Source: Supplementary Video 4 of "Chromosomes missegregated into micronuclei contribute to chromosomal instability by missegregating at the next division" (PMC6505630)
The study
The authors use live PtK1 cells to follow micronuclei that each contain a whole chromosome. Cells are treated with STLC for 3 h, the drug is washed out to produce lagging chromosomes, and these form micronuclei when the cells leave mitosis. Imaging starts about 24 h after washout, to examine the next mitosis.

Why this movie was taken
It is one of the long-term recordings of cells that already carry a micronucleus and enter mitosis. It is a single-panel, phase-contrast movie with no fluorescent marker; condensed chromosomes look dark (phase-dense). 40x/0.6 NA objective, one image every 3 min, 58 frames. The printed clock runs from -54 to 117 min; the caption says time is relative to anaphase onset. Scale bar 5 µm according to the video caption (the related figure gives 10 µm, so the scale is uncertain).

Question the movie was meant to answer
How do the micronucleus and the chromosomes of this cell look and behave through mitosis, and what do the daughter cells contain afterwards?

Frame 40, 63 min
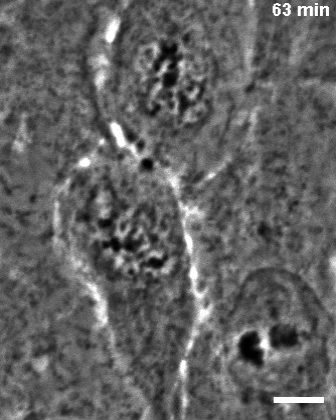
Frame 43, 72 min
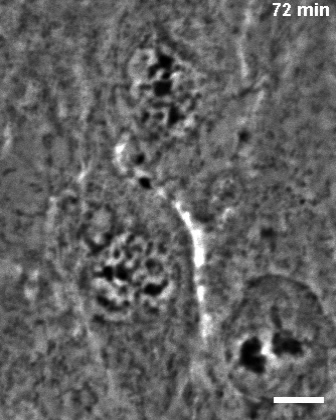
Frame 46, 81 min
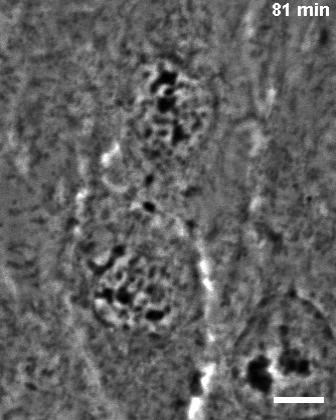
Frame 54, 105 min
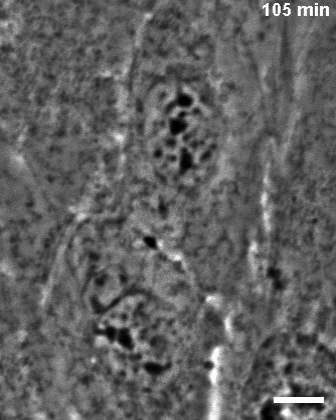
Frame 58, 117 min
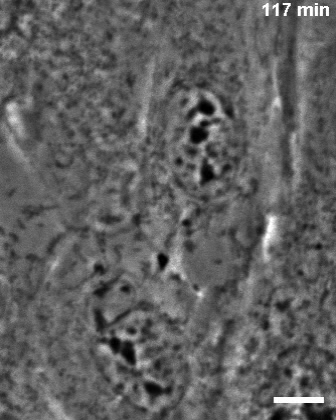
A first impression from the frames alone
A thick, nucleolus-dark curved wall forms between nucleus and compartment and joins the nuclear edge. Seen: a crescent at the base of the pale compartment lengthens into a continuous S- or V-shaped line that runs along the facing edge of the main nucleus. It lasts to the end and moves with the nucleus. It is much thicker and darker than the neighbour's nuclear envelope, which appears as a thin line. Inference: two apposed envelopes alone should not look so dense, so the wall may hold a sheet of compact chromatin, nucleolar material or a folded envelope. Its continuity with the nuclear edge also leaves open one nucleus split by a deep fold, which would change the outcome from 'micronucleus' to 'lobed nucleus'.

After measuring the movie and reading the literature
Dark line where micronucleus touches main nucleus
A dark line forms where a new micronucleus lies against the main nucleus; both other micronuclei we could check against a nucleus show a similar line, so it is most likely an ordinary contact of two envelopes, but no stain proves this and one thick dark corner is unexplained.

No label, z-stack or exchange test exists for this cell, so what the dark line is made of, and whether the two compartments are separate, cannot be tested here. What follows is the best reading of one event.

As this daughter cell rebuilds its nucleus, a pale compartment forms on its upper left flank. It appears where the authors mark a lagging chromosome at 33-36 min, so it is most simply the new micronucleus they report, although their 90 min arrow points slightly above and left of it.

The dark line between compartment and nucleus is real. A crescent at the base is visible at frames 40-42, and a clear V or S lasts from frame 48 to the end, moving with the nucleus. It is darker than 97-100% of random minimum-cost paths in the same frames.

It has unequal parts. The limb is about 5 px wide, no thicker than the neighbour's free envelope (5.5-6.8 px), but about 1.5-2 times deeper. The corner is thick, 6.6-8.5 px. The extension along the nuclear edge is also 7.2-7.6 px in four of five frames, which a plain single envelope does not explain.

The reader argued that two apposed envelopes should not look so dense. In Supplementary Videos 2 and 3, the two opened movies where an unlabelled micronucleus rests on an interphase nucleus, the contact arc is darker than the free rim in 13 of 14 frames; one Video 3 frame went the other way, 0.42. The ratios are 1.3-1.9 and 2.2-4.5 otherwise, against 1.2-1.5 here. Only two micronuclei stand behind this, centres were placed by hand, and the free-standing control in Video 3 was judged by eye. Still, a dark contact line is not special to this cell, and no chromatin sheet is needed for the limb.

A lobed nucleus is less likely: the limb shows no gap in five of five frames, and the compartment rim and nuclear edge part as two outlines at the right. A channel out of focus is not excluded.

The corner is unexplained and seen once. A small nucleolar or compact chromatin body fits, as does a tilted fold. The mother cell had a dark blob at a similar junction, but this is one lineage without a label.

Figure 3B pictures the V at 90 min without comment; neither the searched text nor the supplement describes it. The nearest outside paper opened concerns bud-type micronuclei with dense lamin B1 at their stalks. The finding is mostly ordinary, with one dense corner left open.

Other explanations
1) One lobed nucleus with a deep fold (0.15). For: the line joins the nuclear edge and the bodies stay together to the end. Against: origin at the lagging chromosome, no limb gap in 5 of 5 frames, two outlines at the right. A channel out of plane is untested.
2) Sheet of compact chromatin or nucleolar material along the whole wall (0.10). For: deeper than a free envelope; corner and extension wider. Against: limb width 4.8-5.0 px is not above a free envelope, and similar depth occurs at contacts in Videos 2 and 3. Still open for the corner.
3) DNA-free vacuole pressing on the nucleus (0.05). Against: origin at the lagging chromosome; grey content with dark internal spots in frames 47-58. For: the compartment looked bright in frames 39-44 and has no DNA label.
4) Phase halo or sharpening artefact alone (0.05). Bright nuclear interior beside the line may exaggerate its depth; the line still moves with the nucleus over 30 min.

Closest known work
Nearest: PMC6505630 (opened in part; the source). Same cell and frame in Figure 3B; the MN is reported and the V is pictured but not described. Left as new: only the note that contacts of a micronucleus and a nucleus look dark in phase contrast (this event plus 2 others), and one thick corner. PMC3206950 (passages opened): bud-type micronuclei joined by a chromatin stalk with dense lamin B1 at the stalk; shares a dense junction, differs in arising by interphase budding in blebs. Abstracts only, not opened: PMC8080619 (review of micronucleus envelopes), PMC7502055 (micronucleus fates in HeLa), PMC6051344 (micronuclear chromosomes missegregate), PMC8774169 (nuclear blebs by 3D EM). Six searches brought up no paper on this appearance; titles and abstracts only.

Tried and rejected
A uniform thick wall was rejected: limb, corner and extension differ. My earlier wording that only the corner is thick was also too strong, because the extension is 7.2-7.6 px in 4 of 5 frames. Chance dark texture is unlikely by the random-path comparison, which is imperfect. Growth of the corner was not claimed: thresholded area depends on merging with neighbouring dark bodies. Hand traces that leave the visible line (Video 3 contact frames 13 and 25, free envelope frame 1, MN outer rim) are reported but weak. A free-standing micronucleus was not measured with the a check method. Videos 5 and 8 were not opened (limit of five). Lobed nucleus versus micronucleus cannot be settled from one focal plane.

